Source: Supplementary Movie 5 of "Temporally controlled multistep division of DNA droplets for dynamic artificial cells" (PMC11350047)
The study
The authors build cell-free liquid droplets from two Y-shaped DNA nanostructures, Y_A and Y_B, which do not bind each other directly but are crosslinked by two DNA linkers (90% L_AB, 10% L†_AB). Single-stranded DNA triggers can cut each linker. They test how blocking some triggers with RNA, which the enzyme RNase H degrades, affects droplet behaviour.

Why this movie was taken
It is one of a series varying RNase H or inhibitor RNA. Here RNase H is 0.025 U/µL and inhibitor RNA is 2.0 times the L†_AB triggers, the highest RNA level in the series. L_AB triggers are added uninhibited. Confocal microscopy at 60 °C; green is Y_A (6-FAM), blue is Y_B (Alexa 405). Single merged panel. Printed clock runs from 00:05:00 to 01:03:31, about 1 min per frame; the clock's zero is not defined, but is presumably trigger addition. Scale bar 20 µm.

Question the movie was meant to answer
Does the arrangement of the two DNA components in the droplets change over time under this condition, and if so, when and how?

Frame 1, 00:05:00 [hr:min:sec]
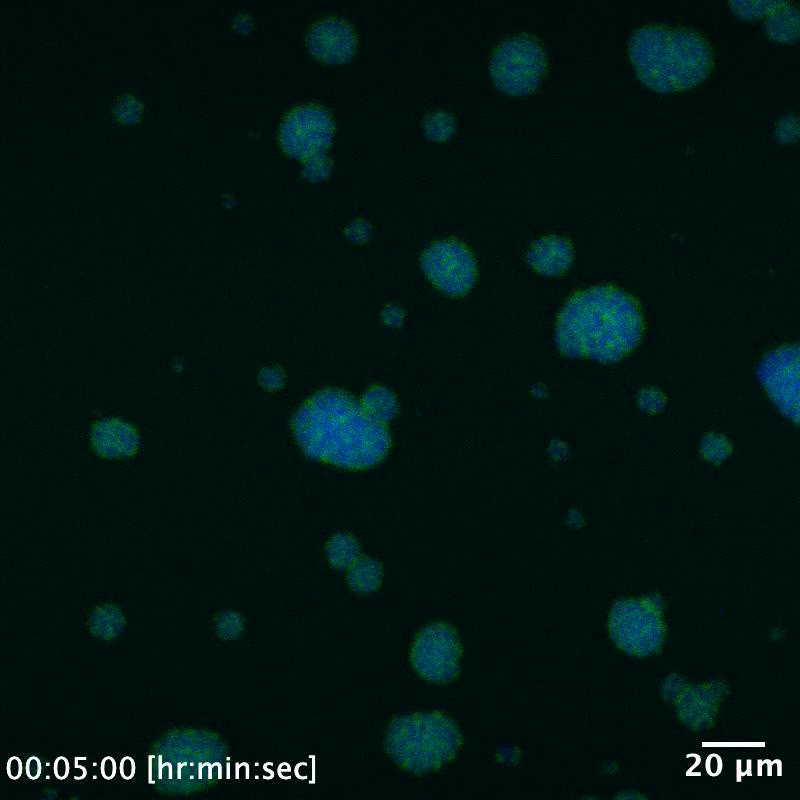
The subjects are cell-free droplets, each a liquid network of Y-shaped DNA whose sticky ends keep binding and letting go at 60 °C. Y_A and Y_B do not bind each other, so only the linkers hold them in one mixed phase. Cutting the linkers should let like pair with like and the two DNAs demix, with any surviving bridges holding the phases together. The L_AB triggers are free to act on the 90% majority. RNA in twofold excess should sequester the L†_AB triggers until RNase H degrades it, so the minority linker works as a delayed tether. The experiment asks whether, and when, that tether gives way.

At 5 min, both DNAs still share every clearly resolved droplet, from a few micrometres to nearly 30 µm across, and no droplet is plainly all Y_A or all Y_B. They are not evenly blended, though: Y_A and Y_B form a fine, micrometre-scale mottle, and Y_A looks enriched at many rims. Probably L_AB cutting has already begun local demixing, although without an earlier frame I cannot exclude initial unevenness, and noise adds some of the grain. Touching pairs and lobed droplets look like incomplete fusions, but one frame cannot show whether they are merging or separating.

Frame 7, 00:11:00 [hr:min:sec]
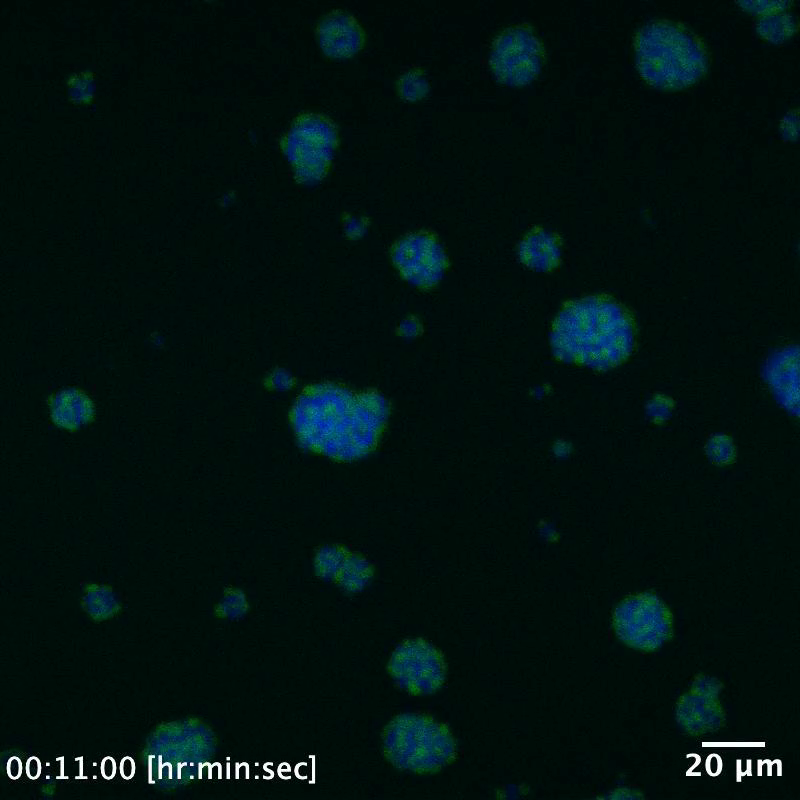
Y_A and Y_B are now demixing inside each droplet. Minute by minute the fine mottle sharpens into distinct Y_A and Y_B domains roughly 3 µm across. Their contrast nearly doubles between 5 and 11 min while their spacing hardly changes, as in early spinodal demixing, where one preferred wavelength grows in strength before coarsening takes over. This steady growth supports active demixing over fixed initial unevenness. The likely cause is that free triggers are cutting L_AB, so each DNA increasingly binds its own kind.

The two phases still stay together: large droplets hold many interspersed domains, while the smallest have room for only a few, often Y_A patches around a Y_B-rich centre. Y_A bulges at the rims make outlines bumpy. Uncut L†_AB, its triggers probably still held by RNA, would bridge the domain boundaries much like a surfactant, a role proposed for linkers in other DNA droplets (PMC10415743), lowering the cost of so much interface.

The earlier ambiguity about touching droplets is resolved for several: side lobes are being absorbed and the paired droplets' neck is broadening, so they are fusing, and the network still flows.

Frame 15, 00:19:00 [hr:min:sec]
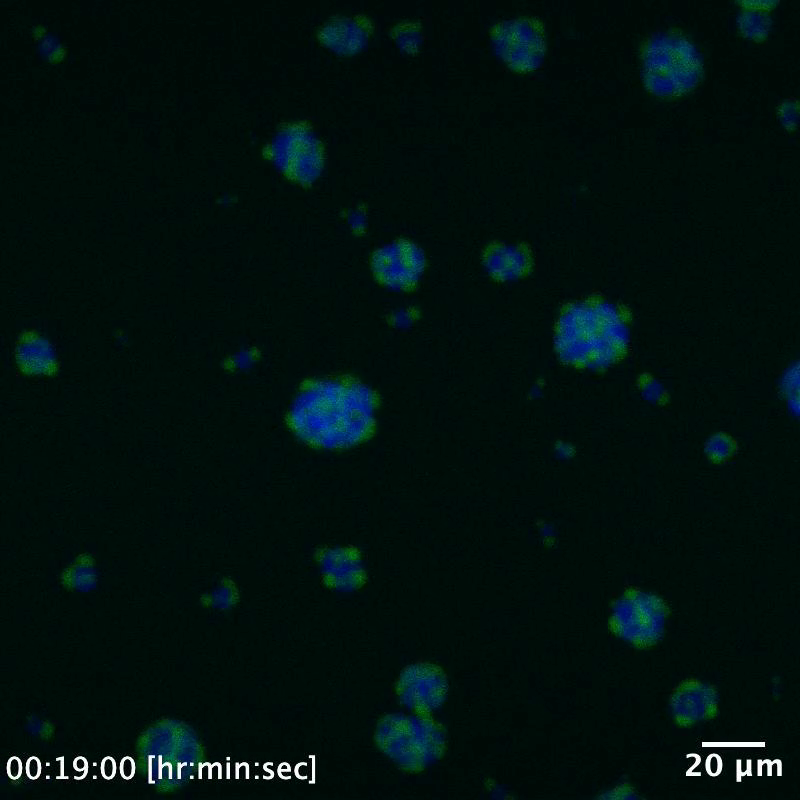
Y_A and Y_B keep demixing without parting. As like domains merge, patches grow to roughly 3–5 µm, and each droplet holds fewer, cleaner ones. The change is gradual, with no abrupt transition, as expected if diffusion and viscous flow of a sticky network set the pace once most L_AB is cut.

Y_A increasingly gathers in rounded caps on the outside. Several of the smallest droplets have resolved into a Y_B centre flanked by two Y_A caps, while larger ones remain patchy with knobbly rims. Caps that bead up yet stay attached suggest partial wetting: the Y_A–Y_B boundary now costs energy, but less than exposing both faces to buffer. Surviving L†_AB bridges probably keep that cost low, so I see no sign yet that the RNA-held triggers have been released, and no clear detachment.

Fusion continues too: the paired droplets have become one compact body and the largest droplet has absorbed its lobe. Two neighbours have come into contact through Y_A alone: a Y_A domain of one now runs without a break into Y_A of the other, while their Y_B stays apart.

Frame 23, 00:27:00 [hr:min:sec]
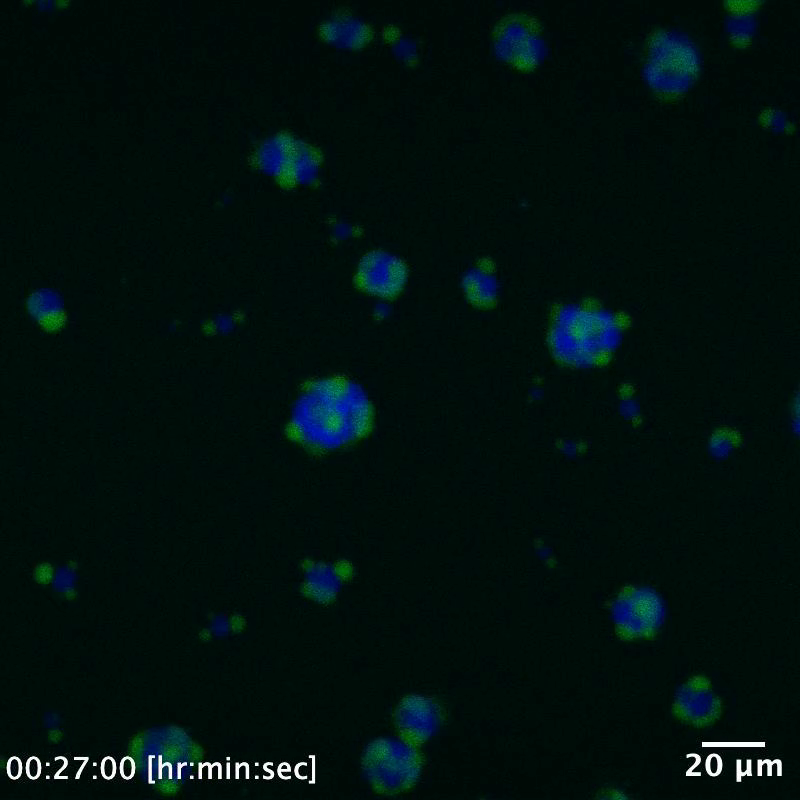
Y_A and Y_B now share less boundary: Y_A caps round into beads with narrower contacts on Y_B-rich bodies. A rising contact angle means the Y_A–Y_B interface is becoming costlier, as expected if bridges are being lost. RNase H may therefore be starting to free L†_AB triggers, but late L_AB cutting or slow relaxation of shape would look similar.

Small droplets lead, probably because they have few domains to merge. Several are Y_B centres with two or three nearly pinched-off Y_A beads, and some beads show a faint gap, though contact may persist outside the optical section. One mid-sized droplet has sorted from a patchwork into a Y_B lobe on a Y_A cap. The largest droplets lag, but have fewer, broader Y_A patches in a more continuous Y_B phase.

Like still fuses with like: a small droplet's Y_A bead has merged into a larger neighbour's Y_A rim within about two minutes, leaving its Y_B sitting beside that rim without spreading on it. The touching pair stays joined through its Y_A neck only, and its Y_B domains remain apart. No wholesale separation has occurred.

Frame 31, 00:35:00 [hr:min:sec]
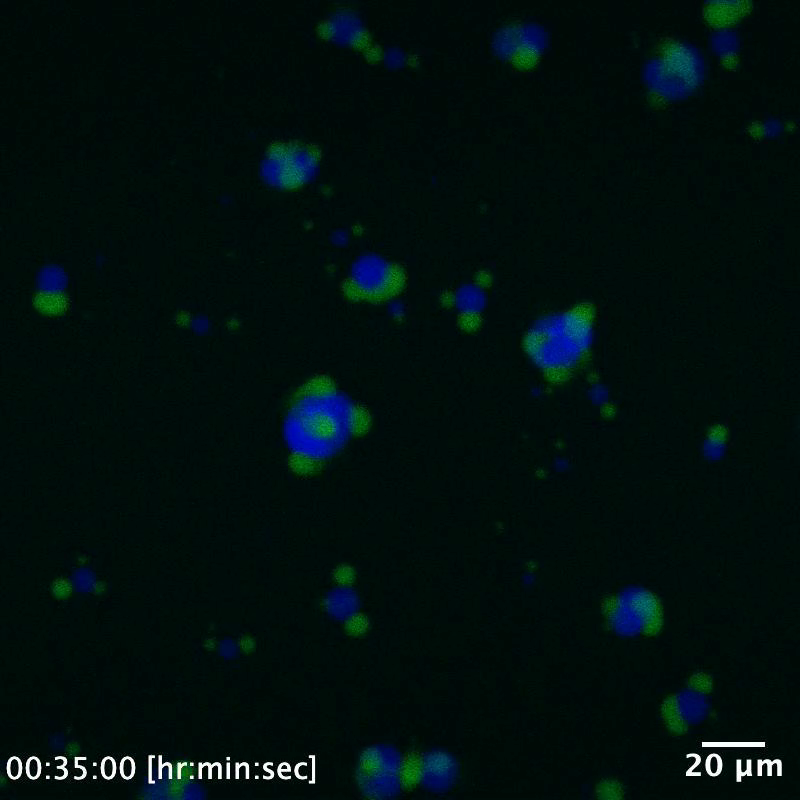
The tether between Y_A and Y_B now appears to be failing, first in the smallest droplets. One only a few micrometres across had split by about 30 min, and several Y_A beads that abutted their Y_B centres at 27 min have since drifted away. One left-side triplet let a bead go within the last minute, leaving a gap of about 6 µm, too wide for contact hidden outside the optical section. This strengthens the case that RNase H is freeing L†_AB triggers to cut the last bridges, though the movie does not show cleavage directly. Small contacts probably go first because they have few bridges and their beads diffuse fast.

Mid-sized droplets remain attached but have sorted into round Y_B bodies with a few Y_A beads or one broad cap, joined by narrowing necks. The largest has merged its rim patches into about three bulging Y_A caps; its central Y_A could be enclosed or lie over the Y_B.

The touching pair shows the same selectivity: the Y_A neck that already joined it has gathered into a bead between two Y_B bodies that stay apart.

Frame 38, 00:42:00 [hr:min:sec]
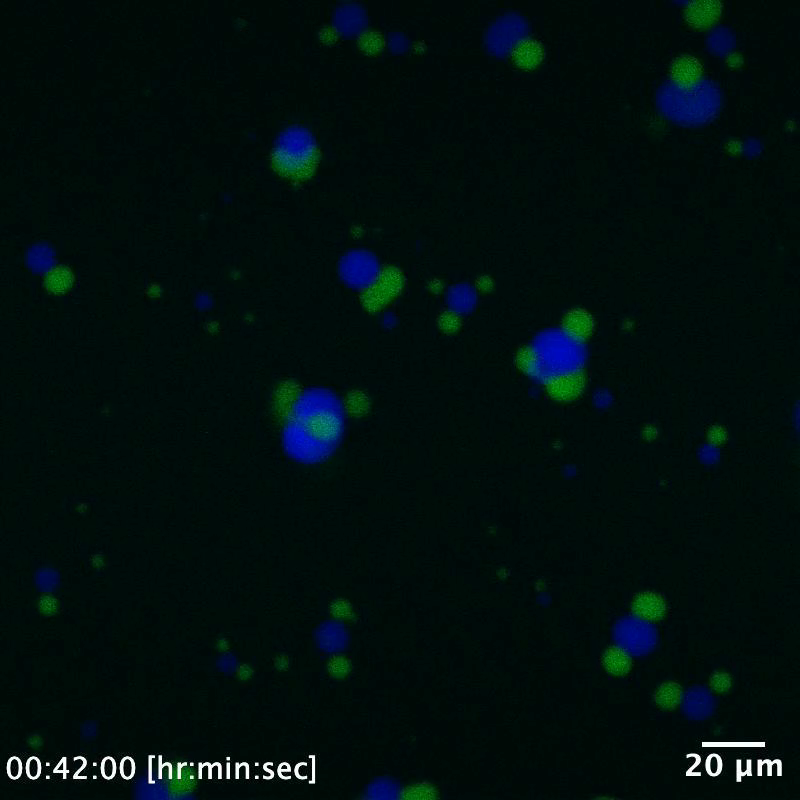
Loss of Y_A–Y_B adhesion has now spread from the smallest droplets to the mid-sized ones. Their Y_A and Y_B have sorted into separate, nearly spherical bodies that meet at narrow contacts: patchworks have become one Y_B body with one or two Y_A beads, and the slower upper-left droplet has become a two-lobed pair. This happened over several minutes without a sudden burst, consistent with RNase H gradually releasing L†_AB triggers to cut the remaining bridges, although slow viscous sorting also contributes.

One Y_A crescent shows the change well: it has unwrapped from its Y_B partner and straightened into a peanut that still touches it along one side. Y_A probably now prefers its own rounded shape to wetting Y_B, but relaxes slowly because the network is viscous.

Like still finds like: a small freed Y_B body merged into that same Y_B partner, and near the top Y_A beads of two neighbouring droplets met and fused into one sphere. Other freed Y_A beads have diffused well over 10 µm from their Y_B partners. The largest droplet still lags: its side beads have narrower contacts, and the Y_A overlapping its Y_B may be a cap seen face-on or still enclosed.

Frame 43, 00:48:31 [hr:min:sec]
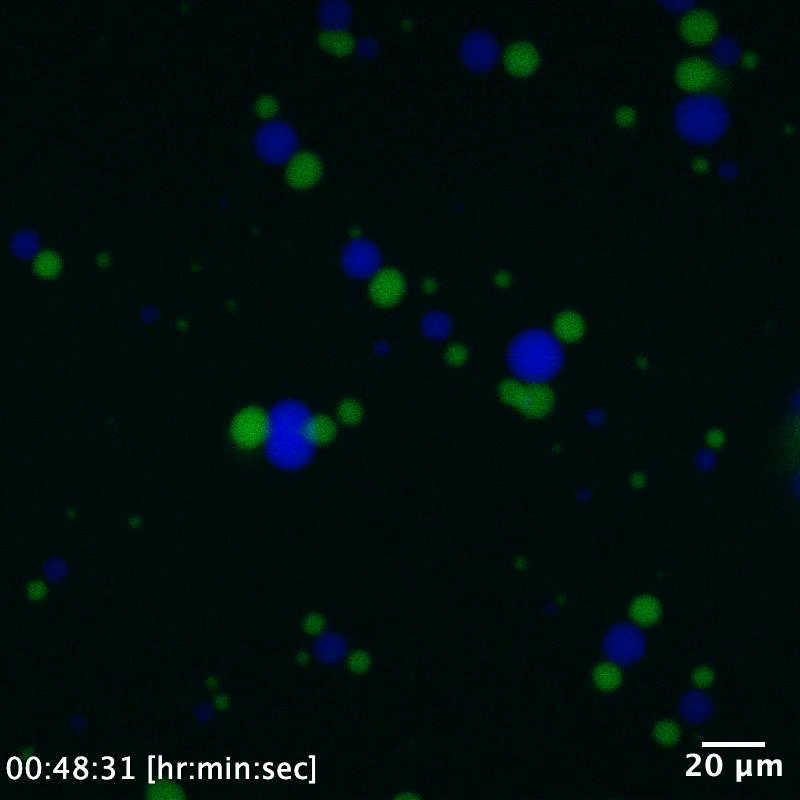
Y_A and Y_B are losing their remaining adhesion even in the larger droplets, so surface tension now rounds each phase almost independently. The largest droplet has shed a side bead, which went from nearly touching at 42 min to about 9 µm off. One mid-sized pair has opened a narrow gap, and the upper-left droplet's broad contact has shrunk nearly to a point between two spheres. Continued L†_AB cutting by triggers released through RNase H fits this best, though cleavage is still inferred. Pairs that still touch may keep a few bridges, or may simply not have diffused apart yet.

Like-with-like binding persists. The Y_A peanut has relaxed into a near-sphere over about six minutes, and two Y_A beads from one large droplet have met and begun fusing beneath its Y_B body, which is now round.

In the largest droplet, the overlapping Y_A has moved steadily to the side, so it was probably an outer cap seen face-on rather than enclosed. Its Y_B remains waisted, probably still relaxing where that Y_A sat. One small freed Y_A bead is now over 20 µm from its former partner.

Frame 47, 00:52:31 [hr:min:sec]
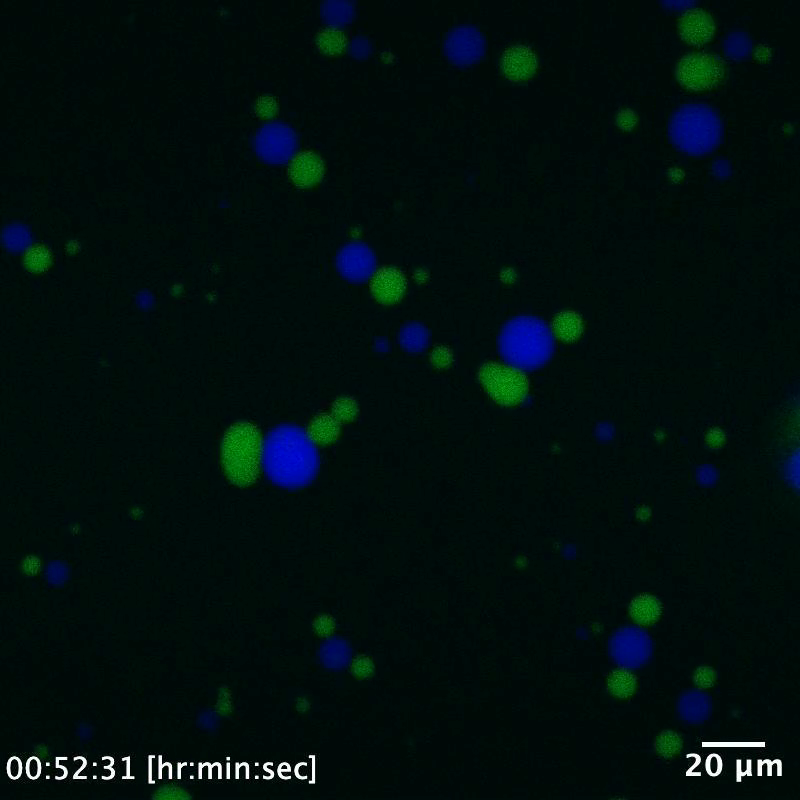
Loss of adhesion is now separating larger Y_A–Y_B pairs: near the top, one pair's narrow gap has grown to about 6 µm, and at upper right a large Y_B body has come off its Y_A partner, leaving a few micrometres of buffer. This continues the gradual bridge loss expected as RNase H releases L†_AB triggers. Thermal motion or flow probably supplies the drift, so pairs still in contact, such as the upper-left triplet, need not still be bridged.

The largest droplet's Y_B has lost its waist and become nearly round as the Y_A beside it moved clear. Its other Y_A partner has lengthened into an oval, probably by fusing with Y_A that had been a blur beneath it, though rotation into the optical section could contribute. The two Y_A beads under the neighbouring large Y_B have merged into one bean-shaped body, so like-with-like binding and viscous flow persist without the linkers. A freed Y_A bead now touches the largest droplet's side bead but has not visibly fused.

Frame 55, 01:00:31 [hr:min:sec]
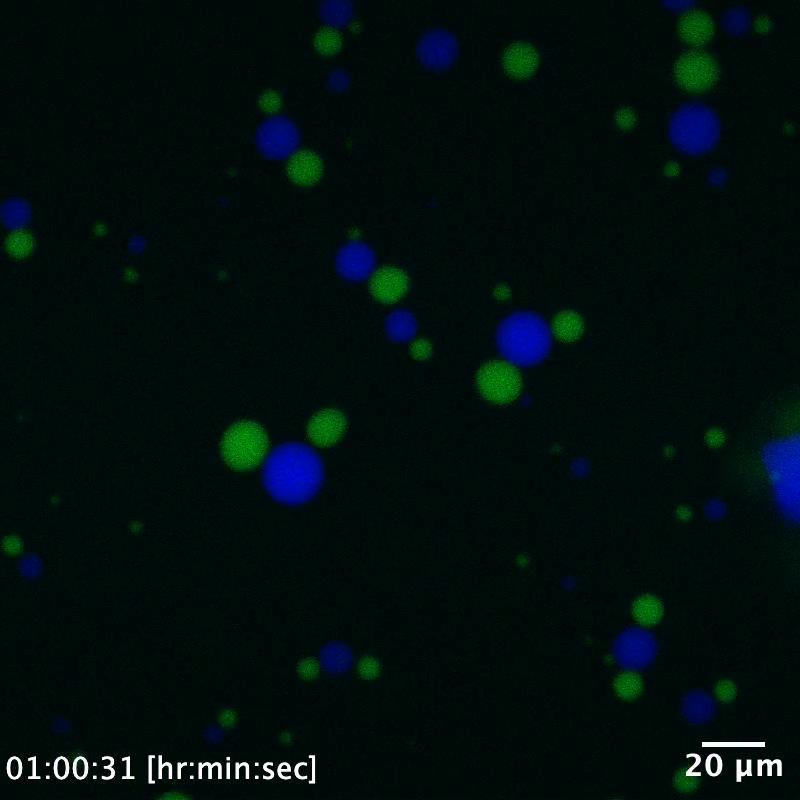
Sorting is now nearly complete, because almost every body is a single-component sphere, but physical separation is not. Among Y_B bodies wider than about 7 µm, 11 of 14 still have a Y_A sphere within touching distance, against only about 2 of 9 smaller ones. The top pair's gap has widened from about 6 to 14 µm, and one of the largest droplet's Y_A partners now sits about 2 µm off its Y_B. In contrast, the upper-left and lower-right groups have kept their spacing to within about 0.2 µm. In a small lower triplet, a Y_A bead swung about 50° around its Y_B without changing its distance. Some short-range attraction, perhaps a few mobile L†_AB bridges, probably still holds such pairs, although settling beside each other on the glass could help.

Like still binds like: the Y_A bead that had only touched the largest droplet's side bead has fused with it over about eight minutes. The other oval and bean-shaped Y_A bodies have become near-spheres. Two small Y_B droplets merged within a few minutes, so Y_B also stays fluid and sticky to itself. A large, irregular Y_B-rich body drifting in at the right edge shows that not everything has rounded.

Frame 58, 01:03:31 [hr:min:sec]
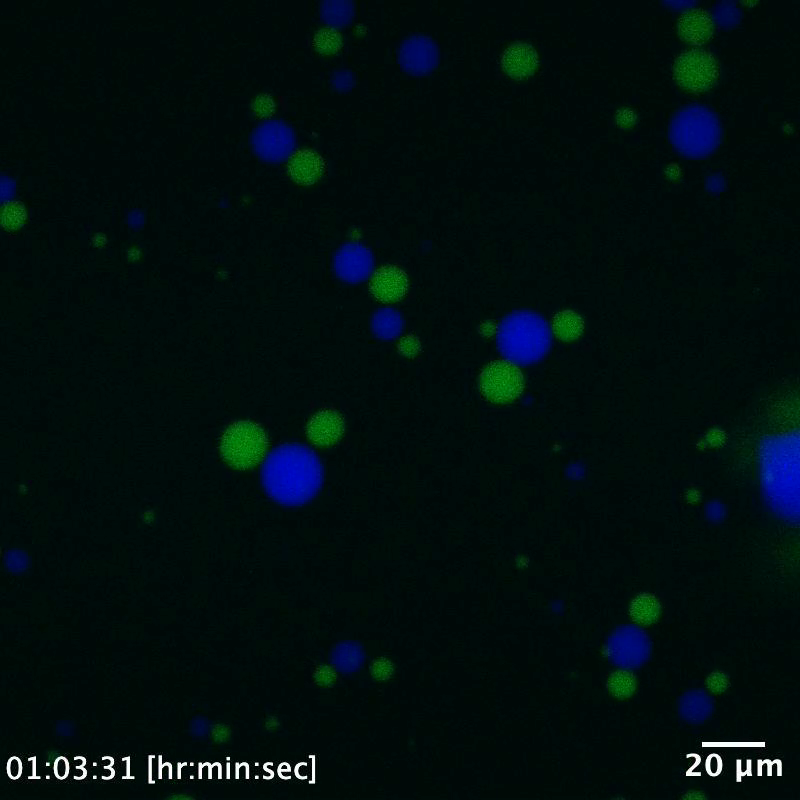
Y_A and Y_B have reached a near-final arrangement in most droplets: single-component spheres that do not visibly remix. Some are free. Near the top, the parted pair's gap grows from about 14 to 20 µm, and beside a large central Y_B a small freed Y_A bead swings around and comes into apparent contact without spreading over it. Yet about three-quarters of the larger Y_B bodies keep a Y_A neighbour at contact distance. Two touching bodies at the left edge shift together by roughly 9 µm, which points to a weak remaining attachment, although shared flow is possible.

Y_A can still meet Y_A: a small bead now touches another near the irregular body, though it has not visibly fused. That huge Y_B-rich body keeps flat faces flanked by out-of-focus Y_A, probably because attached Y_A caps still shape it, as expected if the largest droplets sort last.

Overall, gradual demixing came first, then size-dependent detachment that began between 30 and 35 min and remained partial. This fits early L_AB cutting followed by RNase H-delayed L†_AB cutting, though only comparison across enzyme and RNA levels can establish that delay.

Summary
Each droplet is a liquid network of Y-shaped DNA. Y_A and Y_B bind only their own kind, so linkers must hold them in one phase. At 5 min both share every clearly resolved droplet as a fine mottle. By 11 min this sharpens at nearly constant spacing into domains about 3 µm across, which then coarsen to about 3–5 µm by 19 min, as expected if free triggers cut the majority linker, L_AB. The phases stay attached, with Y_A collecting in outer caps, probably because uncut L†_AB still bridges the boundary. From about 27 min the caps bead up and contacts narrow. Between 30 and 35 min the smallest droplets come apart. Mid-sized droplets sort into touching spheres by about 42 min, and a few larger bodies part between about 44 and 52 min. By 63 min most bodies are single-component spheres, but about three-quarters of the larger Y_B bodies still have Y_A at contact distance. Like still fuses with like. The likely cause of the late phase is RNase H degrading the RNA and releasing L†_AB triggers, but the movie reports only DNA location, not RNA or cleavage.

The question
Yes, the arrangement changes, and the movie shows this clearly: mixed droplets (5 min) become attached patchworks (11–27 min), then sorted Y_A and Y_B bodies that part from about 30 min, starting with the smallest. The 5, 19, 42 and 52 min frames show the sequence best. Sorting is nearly complete by 60 min; physical separation is not. Separation is gradual and size-dependent, and the clock's zero is undefined, so there is no single switching time. As a marker, the area where both DNAs overlap falls below 10% at about 41 min. In the paper's companion movies at the same RNase H, it does so at about 30 min with 1.5 times RNA and 20 min with 1.0 times. At 1.5 times RNA, halving RNase H delays it to about 65 min and doubling it brings it to about 20 min. All five movies form patchworks early, by roughly 10–17 min. This supports RNA and RNase H setting the later delay, but from one movie per condition, with no control lacking RNA or L†_AB triggers among them.

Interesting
First, Y_A repeatedly forms several outer beads around one Y_B core. Y_A may have lower surface tension with buffer, or there may be less of it per droplet. The pattern is clear, the cause uncertain. Swapping dyes, varying the Y_A:Y_B ratio and measuring fusion speed of pure droplets would test this.

Second, small droplets separate before large ones. By 42 min about half the small Y_B bodies have lost contact with Y_A, but almost none of the large. Small ones may have fewer bridges and shorter coarsening paths, or triggers and enzyme may penetrate large networks slowly. I am confident of the trend, not the mechanism. Labelled triggers or a quenched linker could map cutting against depth and size.

Third, contacts persist late. From 48 to 63 min several Y_A–Y_B pairs keep a nearly constant spacing, some while drifting or turning together, whereas freed bodies move apart by many micrometres. A few surviving, mobile bridges are my best guess; another short-range attraction or settling on the glass could also contribute. Two Y_A spheres at upper right that seem to touch without fusing are probably just not in contact, because a narrow dark gap stays between them. I am confident that contacts persist, but not why. Z-stacks, gentle flow or optical tweezers would distinguish the causes.

